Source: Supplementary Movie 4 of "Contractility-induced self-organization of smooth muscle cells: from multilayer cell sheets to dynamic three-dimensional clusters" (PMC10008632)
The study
The authors grow bovine aortic smooth muscle cells (passages 3-10) on flat surfaces, either tissue culture-treated plastic or fibronectin-coated glass, seed them at several densities, and use time-lapse imaging and physical modelling to study how the cell layers organise over days. Which surface and seeding density were used for this movie is not stated.

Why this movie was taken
It is part of the basic description of how these cultures change with time, and follows one cell aggregate. The paper uses "aggregate" for a multilayer, hill-like structure with a dense central portion and cells pointing radially outward at its edge. No drug treatment is mentioned. It is a single grey-scale, transmitted-light view (phase contrast or bright field, 10X objective) with no fluorescent marker, so no colour reports a particular molecule. The printed clock (hours:minutes) runs from 00:00 to 23:40 h, in 72 frames, 20 min apart. Scale bar 100 µm.

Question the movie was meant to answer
What happens to the aggregate, and to the cells around it, over about one day?

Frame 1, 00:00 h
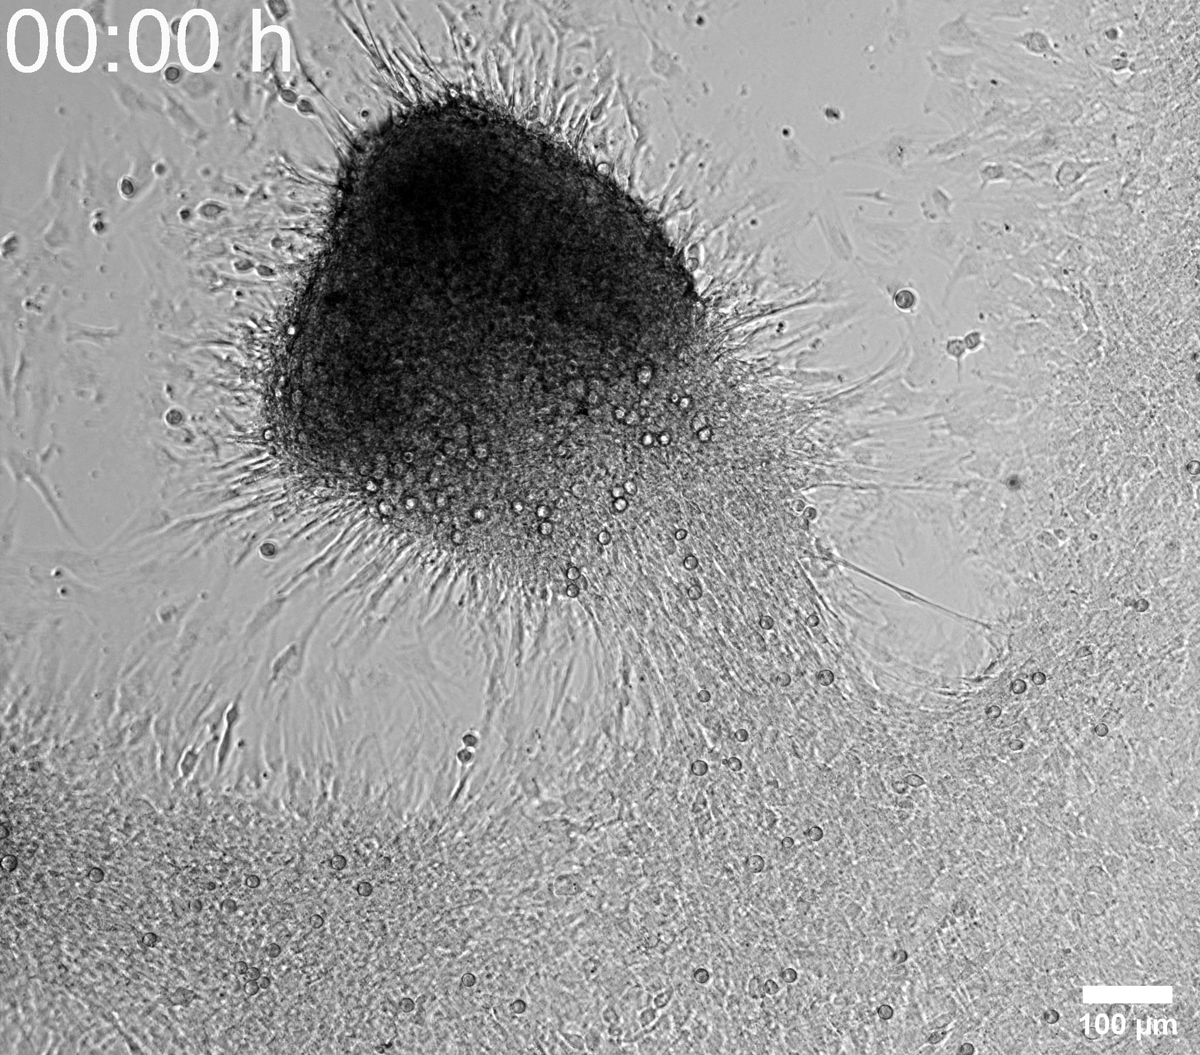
Vascular smooth muscle cells in culture spread, migrate and divide, and they also pull. Their actomyosin works through integrin adhesions against the substrate and through cell-cell junctions against their neighbours. Dense cultures of these cells are known to rearrange into "hills and valleys", probably because contraction gathers cells wherever cohesion and tension overcome adhesion to the surface. The movie asks whether such a hill keeps compacting, stays put, or spreads back out, and what its neighbours do meanwhile.

The aggregate is already mature here. Its cells are piled into a mound roughly 450-500 µm across, so thick that little light passes through its core. Toward the surrounding sheet it thins into a slope, and a broad bridge of cells aligned along its length ties the two together, as expected for tissue under tension. Elsewhere, elongated cells radiate from the rim onto sparsely populated substrate. They could be anchors stretched by the mound's pull or cells crawling outward, and one frame cannot separate these. The thinly occupied zone may be where the sheet retracted as cells gathered, though that happened, if at all, before filming. Rounded cells dot the slope and sheet, and could be dividing, dying or loosely attached.

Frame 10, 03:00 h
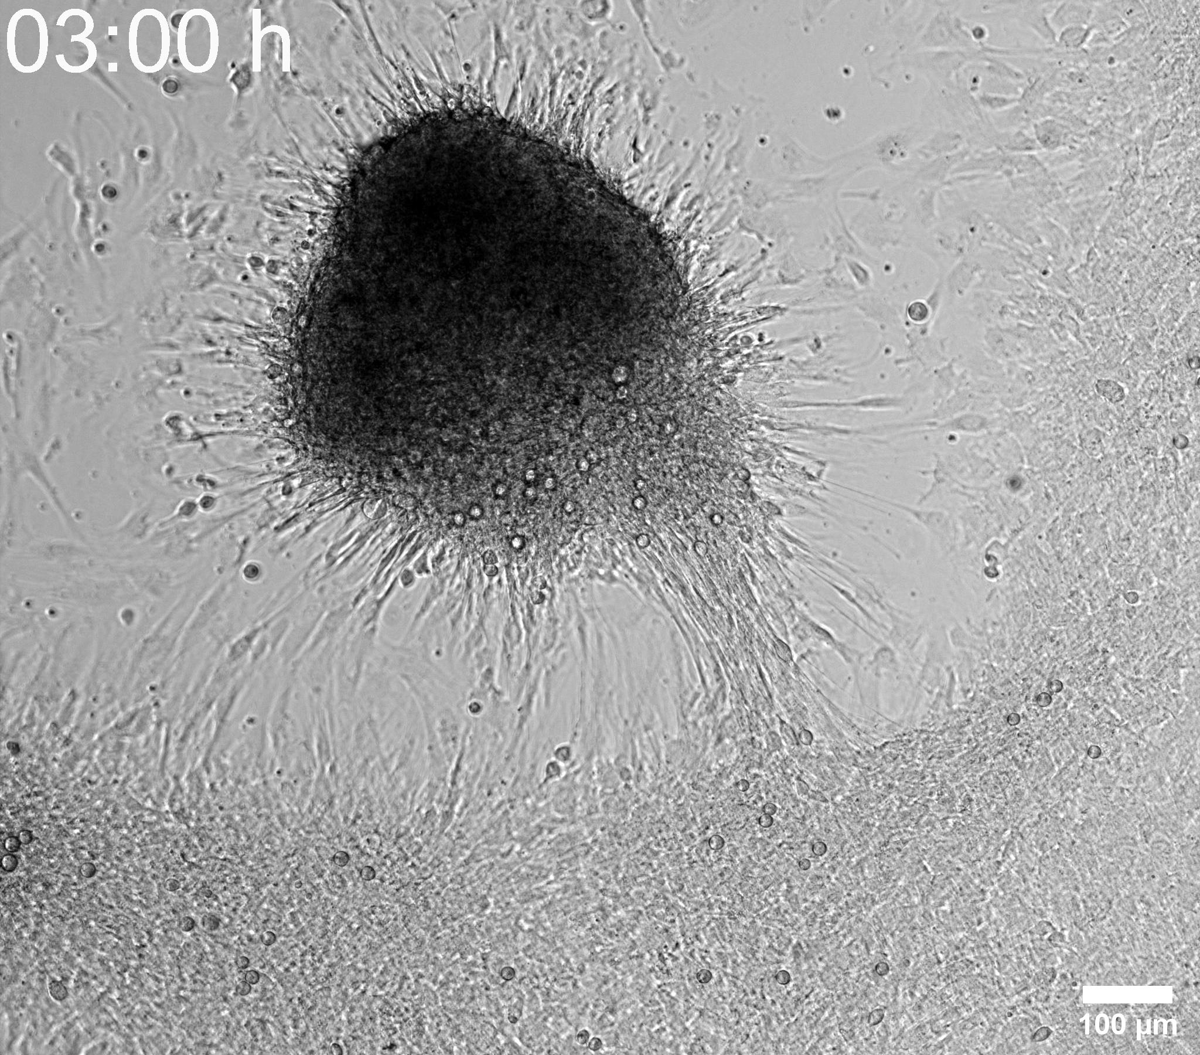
The mound's link to the sheet is giving way, while the mound itself barely compacts: its footprint falls by only about 2%. The bridge has narrowed from roughly 280 to 170 µm at mid-length, and its remaining cells form straighter, more parallel cords. About half of this loss comes in the last hour: after 2 h a clear, curved gap opens where the mound's slope used to merge with the bridge. Cells there probably lost their adhesions or junctions under load and recoiled both ways, which would leave fewer cells carrying the same pull, though crawling out of the gap could add to it.

The mound's free flank has moved inward by 10-15 µm, toward the bridge, as expected if the bridge is pulling on it. The sheet's edge beside the bridge has backed away, so the bridge is not simply being reeled in. Elongated cells still ring the mound, with no clear outward spread; the long strand that spanned the open ground beside the bridge is gone.

The thinly populated ground there already supports division. One cell rounds up at 01:20, is a pair at 01:40 and a long spindle by 02:20; another pair, joined at 01:00, pulls apart by about 02:00.

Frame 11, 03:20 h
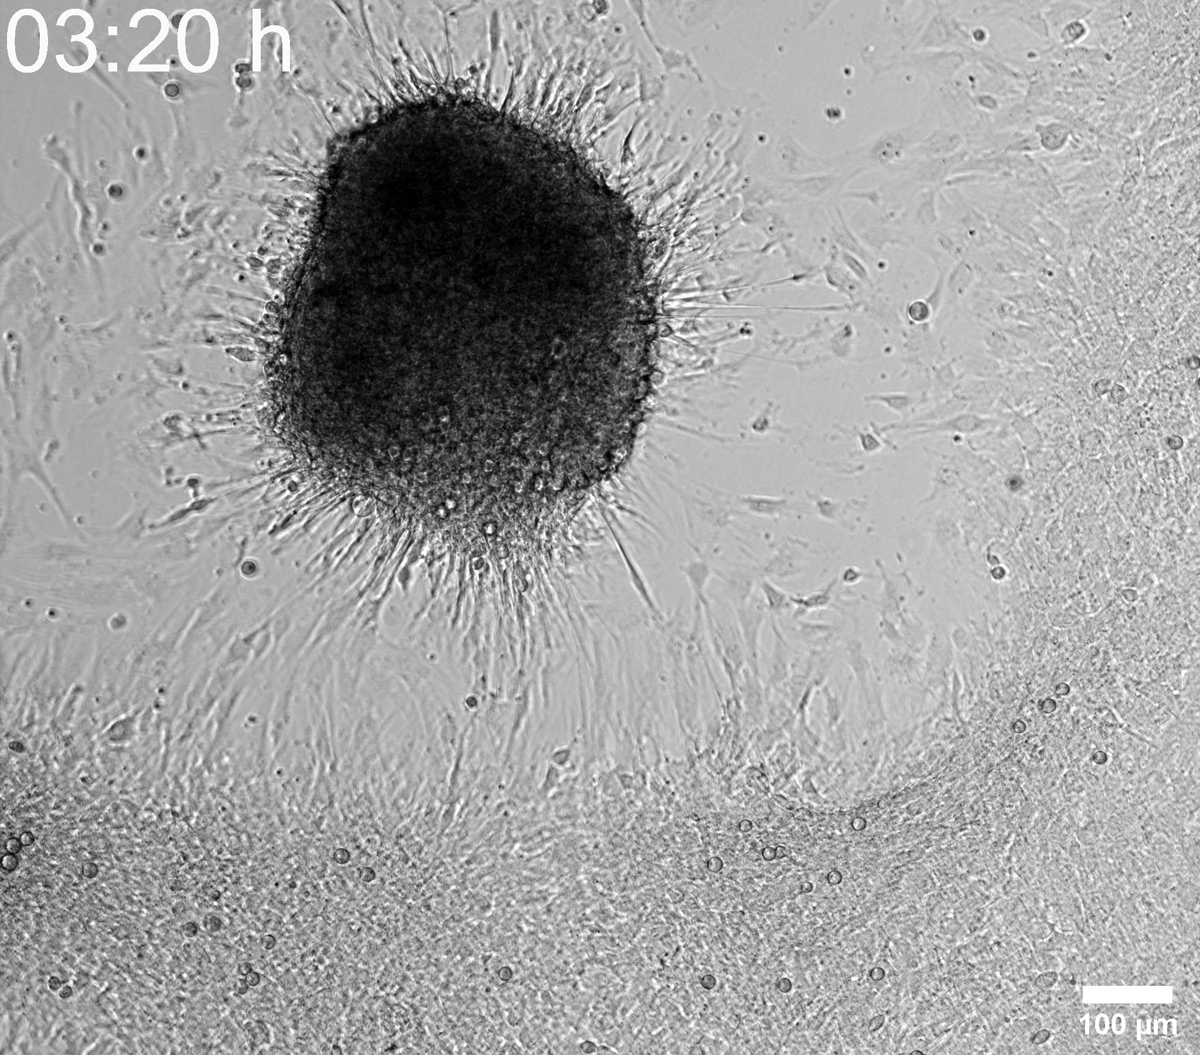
The bridge has snapped, and both ends have recoiled. Within one 20-min interval, its cords vanish and the mound's bridge side pulls in by roughly 110-150 µm. It rounds into a steep, dense margin where it faces the wide gap, while a thin slope survives on the side facing the sheet. That is far faster than smooth muscle cells usually crawl, so stored actomyosin tension, released as junctions or adhesions failed, is the likelier cause. With fewer cords sharing the load, the last ones probably failed in a cascade, though the break itself falls between frames.

The mound's opposite flank shifts outward by about 20 µm, so the bridge had been pulling the whole mound toward the sheet. The sheet was loaded too: its edge springs back some 60-70 µm into a dense, curved band, and rounded cells near the old attachment move about 30-40 µm, those deeper in under 10 µm. Scattered cells remain where the bridge lay, probably held by their own substrate adhesions, while a few thin, straight strands still reach out from the mound.

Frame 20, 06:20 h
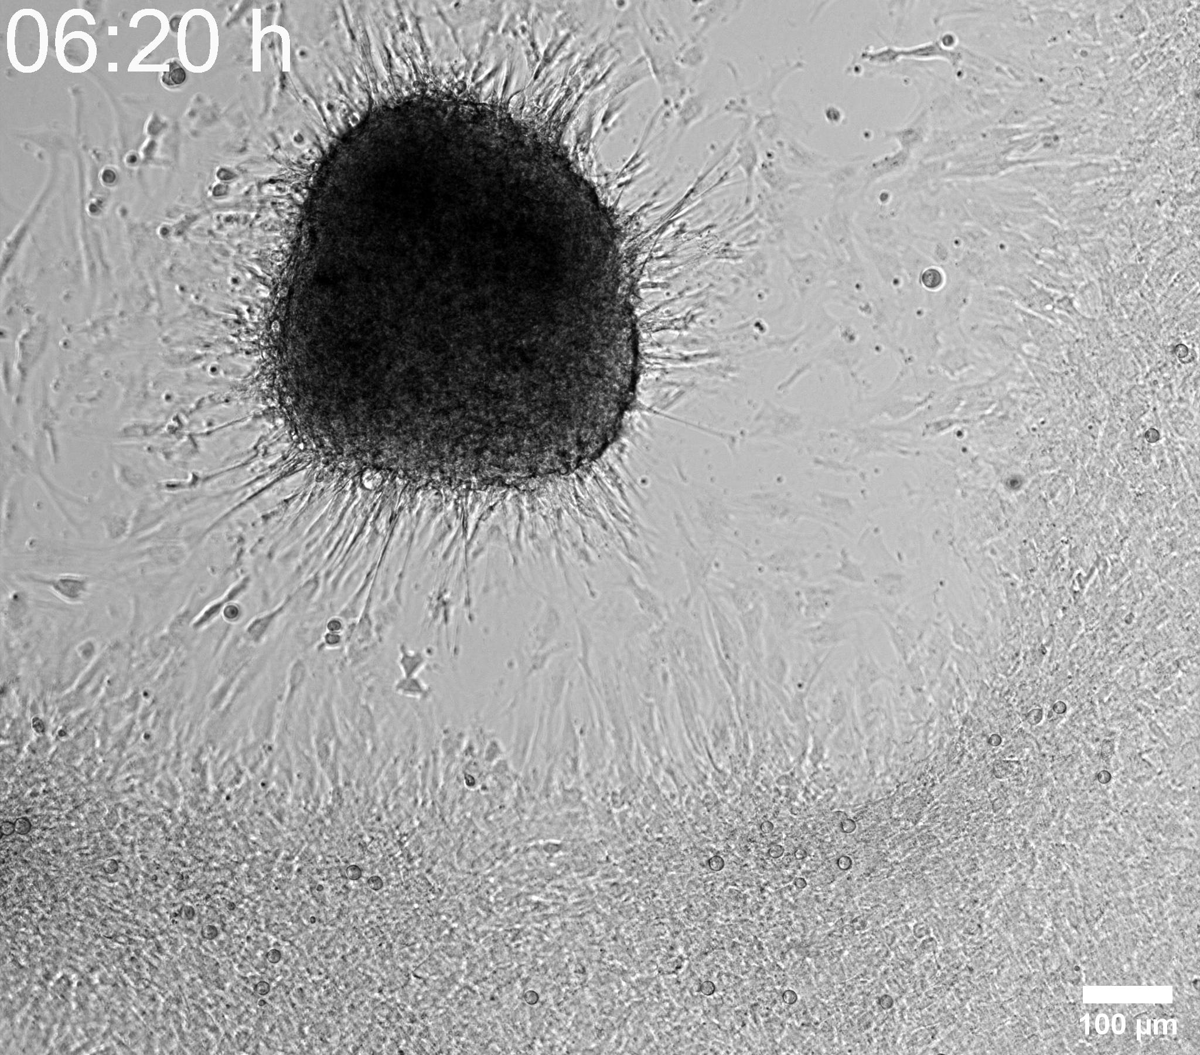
The mound is finishing its recoil slowly, by contraction and remodelling rather than by another break. The thin slope left on its sheet-facing side draws in by 40-70 µm, most of it by 05:20, and then slows, while the torn margin facing the wide gap retreats only 15-25 µm. The whole footprint falls by about 8% over these 3 h. That decay fits a viscous, cohesive tissue in which cortical actomyosin shrinks the free surface and cells slide past one another, with peripheral adhesions probably resisting. The margin is now compact, and elongated cells still radiate from it, so compaction has not turned into spreading.

The sheet responds differently. Its compressed edge band becomes more diffuse while its rounded cells barely shift, and elongated cells at its border extend into the gap. Several cells stranded there have flattened, suggesting re-adhesion. One flat cell in the gap rounds up at 05:20, splits into two by 06:00, and both daughters are spreading by 06:20; a second cell, at the tip of the fringe, rounds up and becomes a pair over the same 40 min. The cleared substrate therefore supports dividing cells.

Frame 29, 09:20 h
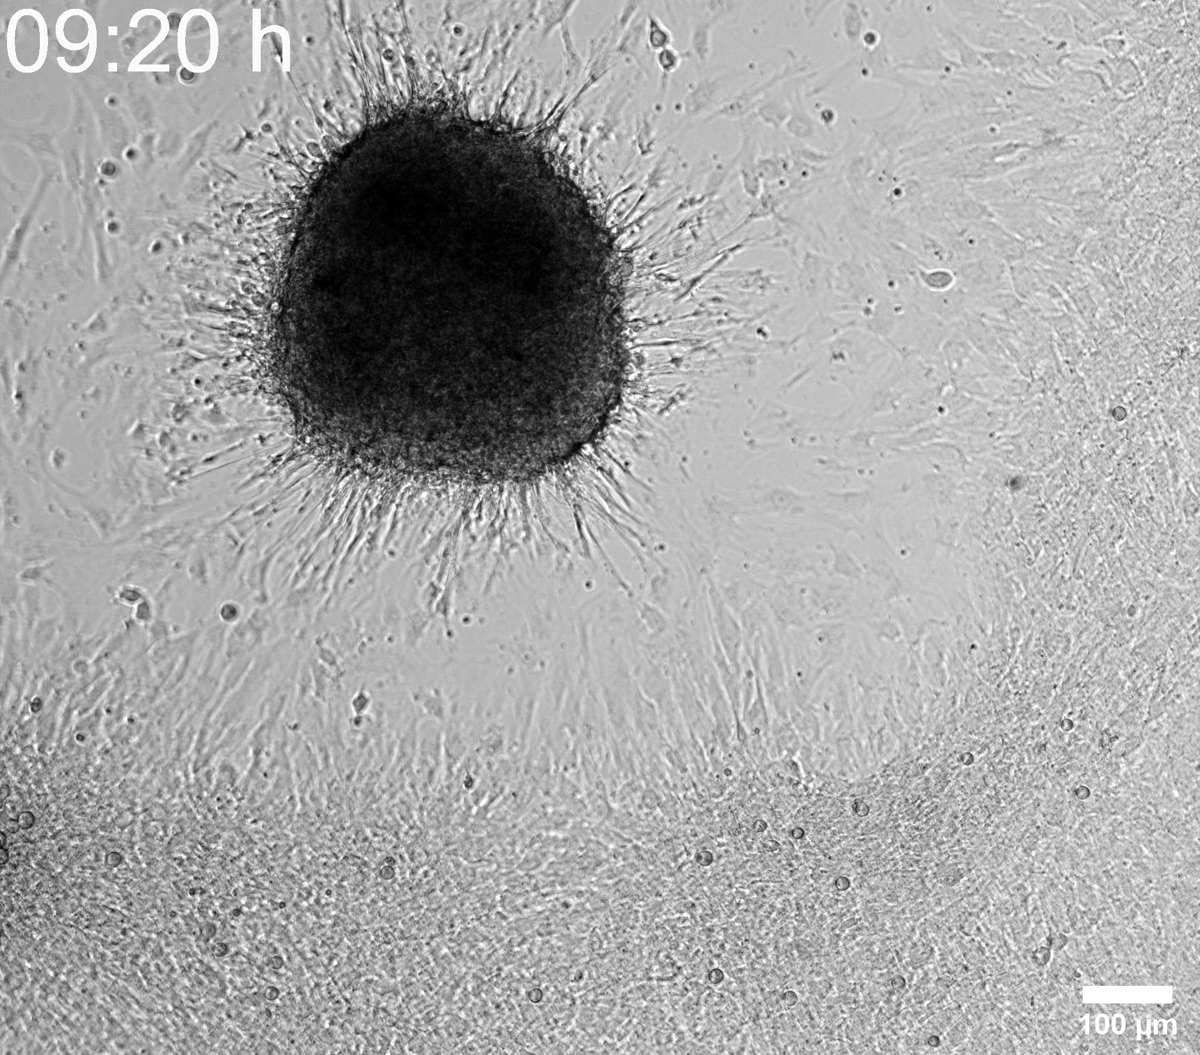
The mound is still contracting steadily rather than settling. Its footprint falls by about another 8%, nearly as much as in the previous 3 h, and it narrows by 15-20 µm across. The torn side and the far end from the sheet draw in by 10-20 µm, while the flank opposite the tear holds its place. The corners, especially the sheet-facing one on the torn side, soften into a rounder outline. Cortical tension and cohesion probably still smooth the free surface, while adhesion to the substrate and packing of the core resist. Cell loss or added height could also shrink the footprint, and this view cannot exclude either.

The radial cells persist all round the rim without clearly lengthening their overall reach. They look more crowded on the flank away from the sheet, perhaps because the retreating margin exposes their bases or because cells are crawling outward.

The sheet stays largely in place, its elongated border cells still pointing into the gap. The two daughters from the gap division, still joined at 07:20, have separated and flattened by 08:20, which confirms it. Near the sheet border, another isolated cell rounds up by 08:40 and is two compact bodies by 09:20, probably a further division.

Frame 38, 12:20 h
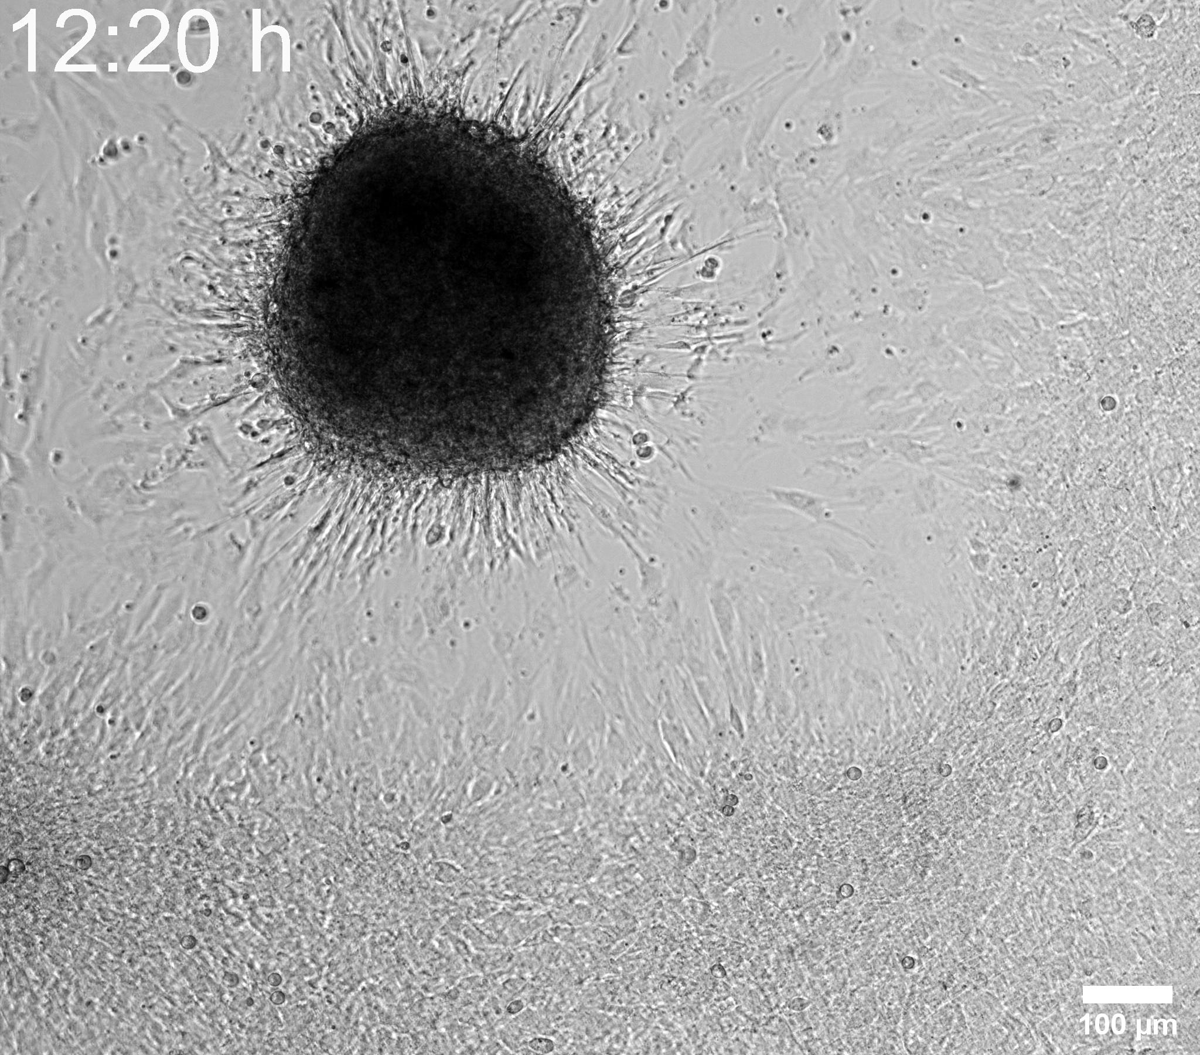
The mound's compaction is slowing, and the mound is beginning to shift sideways. Its footprint falls by about 5% in 3 h and its width by 10-15 µm: the torn side draws in by about 15 µm and loses more of its sheet-facing corner, while the opposite margin bulges out by 5-10 µm. The core's own texture moves up to 10 µm the same way, so this is probably the start of a creep of the mass toward its better-anchored flank, and not only a redistribution of cells at its surface.

The radial fringe is active without clearly advancing. On the torn side a single rounded cell at 12:00 is a touching pair by 12:20, good evidence of division, and other cells in the fringe round up around the same time. These cells are therefore probably anchored, proliferating cells as well as tethers. The sheet-facing fringe has lost its longest strand but looks more even and closely packed.

In the gap, several refractile, rounded or tapered cells no longer stand out, and broad flattened cells are easier to see, consistent with re-spreading, though detachment could explain some losses. The sheet's dense edge band keeps relaxing without bridging the gap.

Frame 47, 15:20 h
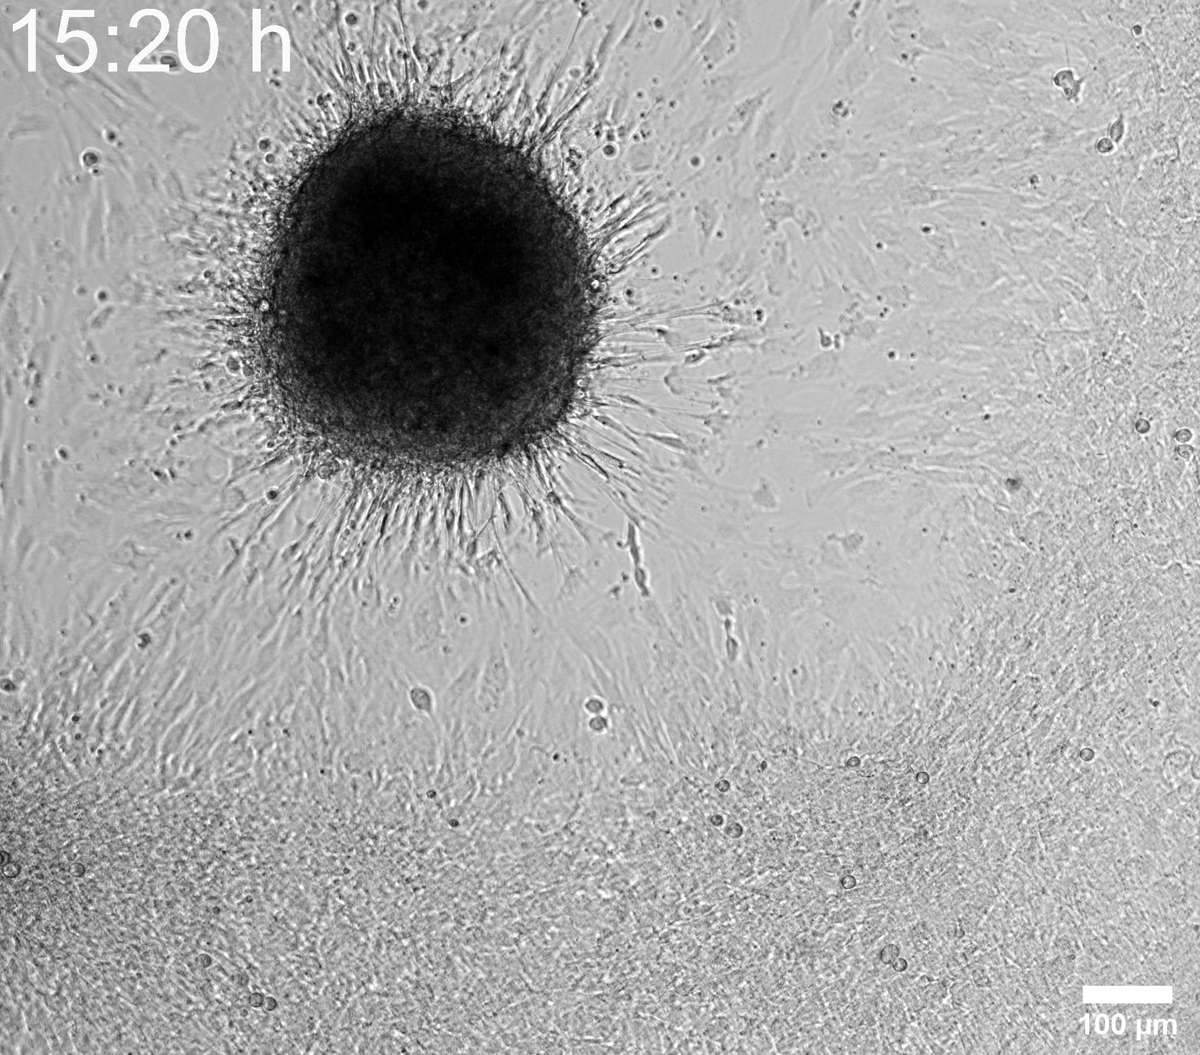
The sparse zone around the mound is repopulating by cell division while the mound itself creeps. In the gap, a flat, elongated cell rounds up at 12:40, becomes a joined pair by 13:20, then stretches apart into daughters about 90 µm from each other by 14:20. By 15:20 both have nearly flattened back onto the substrate. At least three more rounded cells, at the fringe and between it and the sheet, become pairs between 14:00 and 15:20; two of these pairs are already elongating. Rounding probably reflects mitotic loosening of adhesions and cortical tension, with re-spreading as adhesions rebuild. The cells plainly have room to divide and are not merely stretched remnants, although divisions in the dense sheet would be harder to see.

The mound draws in by 20-30 µm on its torn side, advances about 10 µm on the opposite flank, and carries its core texture about 10 µm the same way, while the sheet stays put. Its footprint falls by only about 4%, so movement now contributes at least as much as shrinkage. The radial fringe persists; unequal pull by its two sides could drive the creep. The strip between mound and sheet is starting to look fuller, but new cells have not yet closed the wider gap.

